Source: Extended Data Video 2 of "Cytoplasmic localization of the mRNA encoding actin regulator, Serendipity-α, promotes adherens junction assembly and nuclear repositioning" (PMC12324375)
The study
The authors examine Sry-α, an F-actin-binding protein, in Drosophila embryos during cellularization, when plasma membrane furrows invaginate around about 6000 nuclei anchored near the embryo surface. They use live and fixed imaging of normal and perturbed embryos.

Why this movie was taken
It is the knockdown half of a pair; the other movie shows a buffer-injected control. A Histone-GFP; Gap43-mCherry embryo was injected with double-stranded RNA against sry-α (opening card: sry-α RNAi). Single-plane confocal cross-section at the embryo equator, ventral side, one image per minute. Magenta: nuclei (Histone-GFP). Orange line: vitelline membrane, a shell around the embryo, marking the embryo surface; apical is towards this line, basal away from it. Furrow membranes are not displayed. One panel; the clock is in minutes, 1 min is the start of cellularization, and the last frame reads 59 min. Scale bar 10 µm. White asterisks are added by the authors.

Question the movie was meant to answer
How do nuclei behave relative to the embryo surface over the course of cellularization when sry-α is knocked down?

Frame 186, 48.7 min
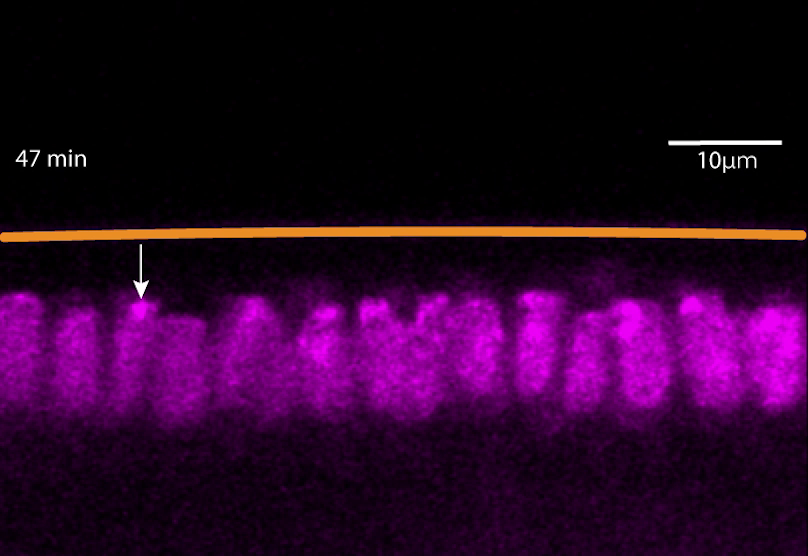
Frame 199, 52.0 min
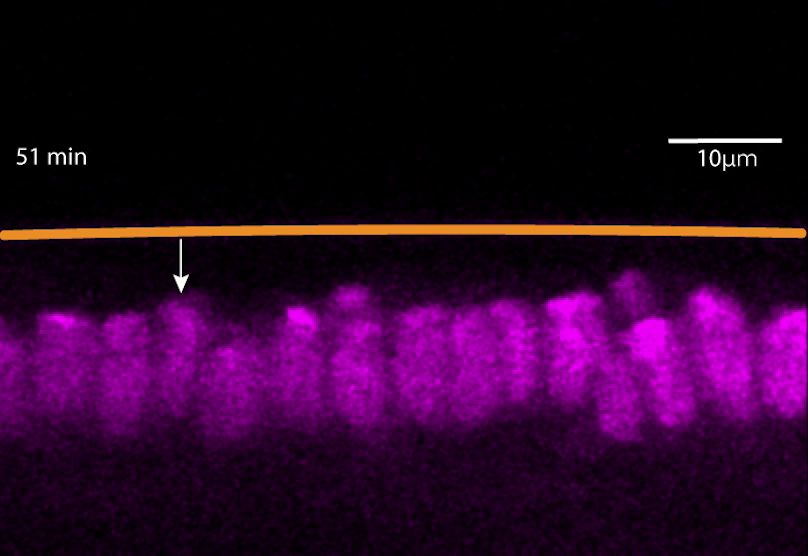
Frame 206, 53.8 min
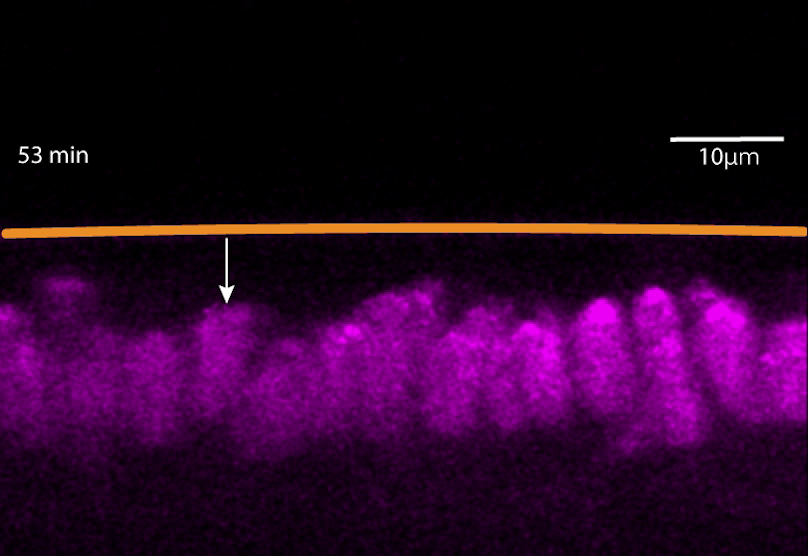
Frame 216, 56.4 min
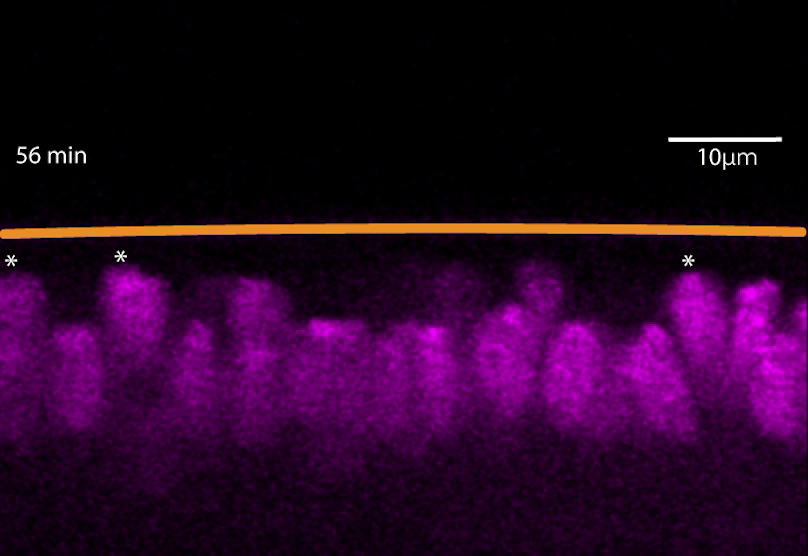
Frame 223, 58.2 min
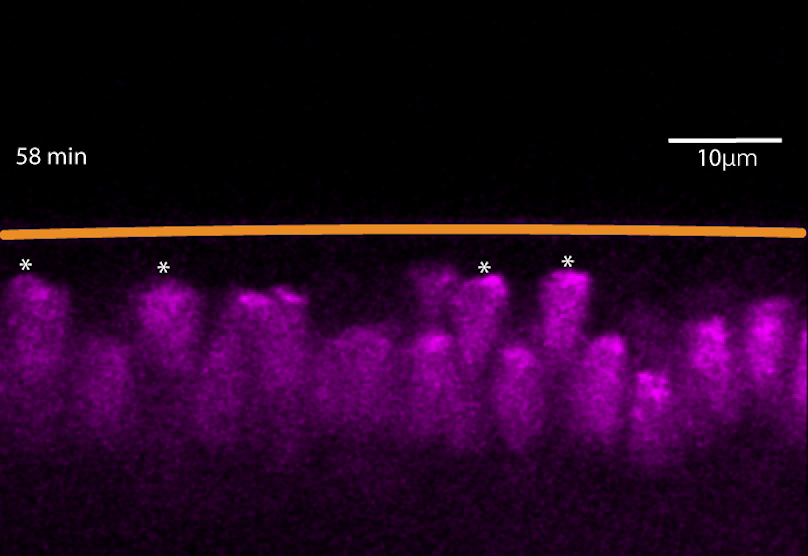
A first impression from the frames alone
The far-side pop-up may be foreshadowed: faint shallow and faint deep chromatin sit at the same site about 8 min before the asterisk. At clock 47 and 49 min a faint patch of Histone-GFP lies about 3 µm below the vitelline membrane, above the row, while another faint patch extends below the bases of nearby nuclei. By 51 min the shallow patch is a distinct cap at about 3.5 µm and a deep nucleus stands out beneath it. At 55 min a marked apical nucleus occupies about the place that the sliding row would bring it to. The two-level arrangement may therefore exist just outside the optical section while the in-plane row still looks even. That would shift the start of disorder earlier, and would mean some apical nuclei never descended rather than popping up. The tip in between, at 53 min, lies nearer 4.5-5 µm and its identity is uncertain, so a real rise is still possible.

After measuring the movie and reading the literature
Some 'popped-up' nuclei may enter from outside focus
In this one-slice movie of a fly embryo lacking an actin regulator, six of eight nuclei that can be matched to the authors' 'pop-up' marks first appear dim and already near the surface and then brighten, as if entering the slice, but the movie cannot show whether they had risen before that, and the early faint patch in question is probably a different nucleus.

What is missing comes first: these are single sections taken once a minute, so no measurement here can show where a nucleus lay before it became visible. Whether marked nuclei had first descended stays untested.

Fly nuclei normally move away from the surface during cellularization. In sry-α knockdown they do so poorly, and the authors mark some that 'pop up' late. The first reader saw faint chromatin above and below the row about eight minutes before one mark and suggested nuclei that never descended.

The shallow patch is real. It stands 4-8 robust deviations above background at most time points from 46 to 51 min, near 3 µm, and drifts with the row. A cap at this site goes back to 37 min. Such caps also occur in both control movies, where no surface nuclei were seen, so they do not forecast pop-ups.

Its link to the asterisk is weak. It sharpens but lies at about 4 µm by 52 and 5 µm by 53 min. At 54 min a second faint cap appears at about 2.2 µm beside a bright tip at 5 µm, and at 55 the marked nucleus is there at 2.5-2.8 µm. Leaving and re-entering the section is not excluded; a small residue remains at 51-53 min. The distinct deep nucleus was not hidden: it sank within the section, base 16 to 19 µm.

I followed eight marked nuclei. Six begin dim, at 0.17-0.42 of row brightness, and reach 0.74 or more within three minutes. Five of these show no net rise while brightening; one becomes 1.1 µm shallower in its first minute. Two do not fit: one sinks, one is bright throughout. None of the eight was followed rising by 1 µm or more at full brightness. The same measurement does follow rising nuclei in the sry-α morpholino movie, one from 6.2 to 3.0 µm. That riser dims to 0.50 on the way, so brightness is an imperfect gauge. Entry into the section is therefore the better reading for most of the six, at about 0.55, not a demonstration. A drop in frame match and a faster slide at 52-55 min fit it. Its cause is untested.

The morpholino rise shows that reversal can happen, so 'never descended' cannot be general. The paper reports reversal and plots embryo means; fixed null embryos also have uneven nuclei. Nuclei dispersing in depth and vanishing from a plane are known from germband extension. What is left as new is one count in one embryo: a caution, not evidence against the paper's main defect. Thin z-stacks every 15-20 s would decide it.

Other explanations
1. SAME NUCLEUS, ALWAYS APICAL (first reader). For: a near-continuous site track sliding to about the right place; caps at 46-49 and 54 have similar onset (2.2-2.5 µm), so one nucleus could leave and re-enter; a residual z of 3-4 at 51-53. Against: the focused cap lies at 4-5 µm by 52-53; two tips coexist at 54. About 0.2.
2. GENUINE RISE (authors). For: followed in plane in the morpholino movie; a rise outside the section, or within one unsampled minute, is not excluded for any of the six. For the right nucleus the tip could go from 5 to 2.7 µm in one minute. Against here: none of 8 was followed rising at full brightness, and the separate faint cap at 54 would need another source. About 0.25 for an in-plane rise of the right nucleus; unseen rise elsewhere cannot be rated well.
3. SCATTER OR HAZE. Against: small, moves with the row, sharpens. About 0.1 for the shallow patch; about 0.4 for the weak deep patch.
4. BRIGHTNESS IS A POOR PLANE GAUGE. The morpholino riser itself dims from 0.70 to 0.50 and recovers to 0.77, so partial dimming occurs in a riser; the six start lower (0.17-0.42). Weakens, does not remove, the entry reading.
5. EARLY GASTRULATION FLOW carrying tissue through the plane: fits the faster slide after 49 min; untested, compatible with the best explanation.
6. PRE-EXISTING TWO-LEVEL PAIR. Against: the deep member sank in plane by about 3 µm over 48-52 min. About 0.15.

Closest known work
Nearest: PMC12324375 (source, opened): same pop-ups read as reversals; no test of entry from outside the plane.
PMC11450824 (opened, passages): nuclei disperse in depth and disappear from an imaging plane in fly germband extension. Same plane-exit effect; later stage, normal tissue, no sry-α.
PMC12697561 (opened, passages): microtubule-dependent dispersion of germband nuclei from a common apical plane; later stage, nuclei go basal.
PMC7342018 (abstract only): staggered nuclei in wing disc; distant.
Left as new: only the count that 6 of 8 followed marked nuclei in this one movie appear dim and shallow before brightening. Searches returned no 3D account of sry-α pop-ups.

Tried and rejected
Noise or compression as the patch: rejected, persists over many minutes and slides with the row. Cap and asterisk as one object: not supported. Deep partner as hidden nucleus: rejected for the distinct one. Caps as predictor: rejected, also in controls; that automatic count is crude and used only for non-specificity. My first brightness measure (mean over 3-6 µm) was dropped as proof because a rising tip alone would raise it; replaced by peak brightness below each nucleus's own tip, with morpholino positive controls. Measurements against my reading: x49 gets shallower by 1.1 µm in its first minute; two of eight marked nuclei do not fit; left nucleus reads 0.49 at 55 min after 0.90 at 54 (column chosen off centre) and its tip at fixed threshold goes 4.0 to 3.0 µm; x1 and x39 dim again; the morpholino riser dims midway; the third morpholino track jumps 1.7 µm as it dims (0.90 to 0.52), which resembles the entry pattern or an identity change. A script to list asterisks in the morpholino movie returned none, so of its followed nuclei the second and third were not matched to marks. Identities across 53-56 min were assigned by eye.

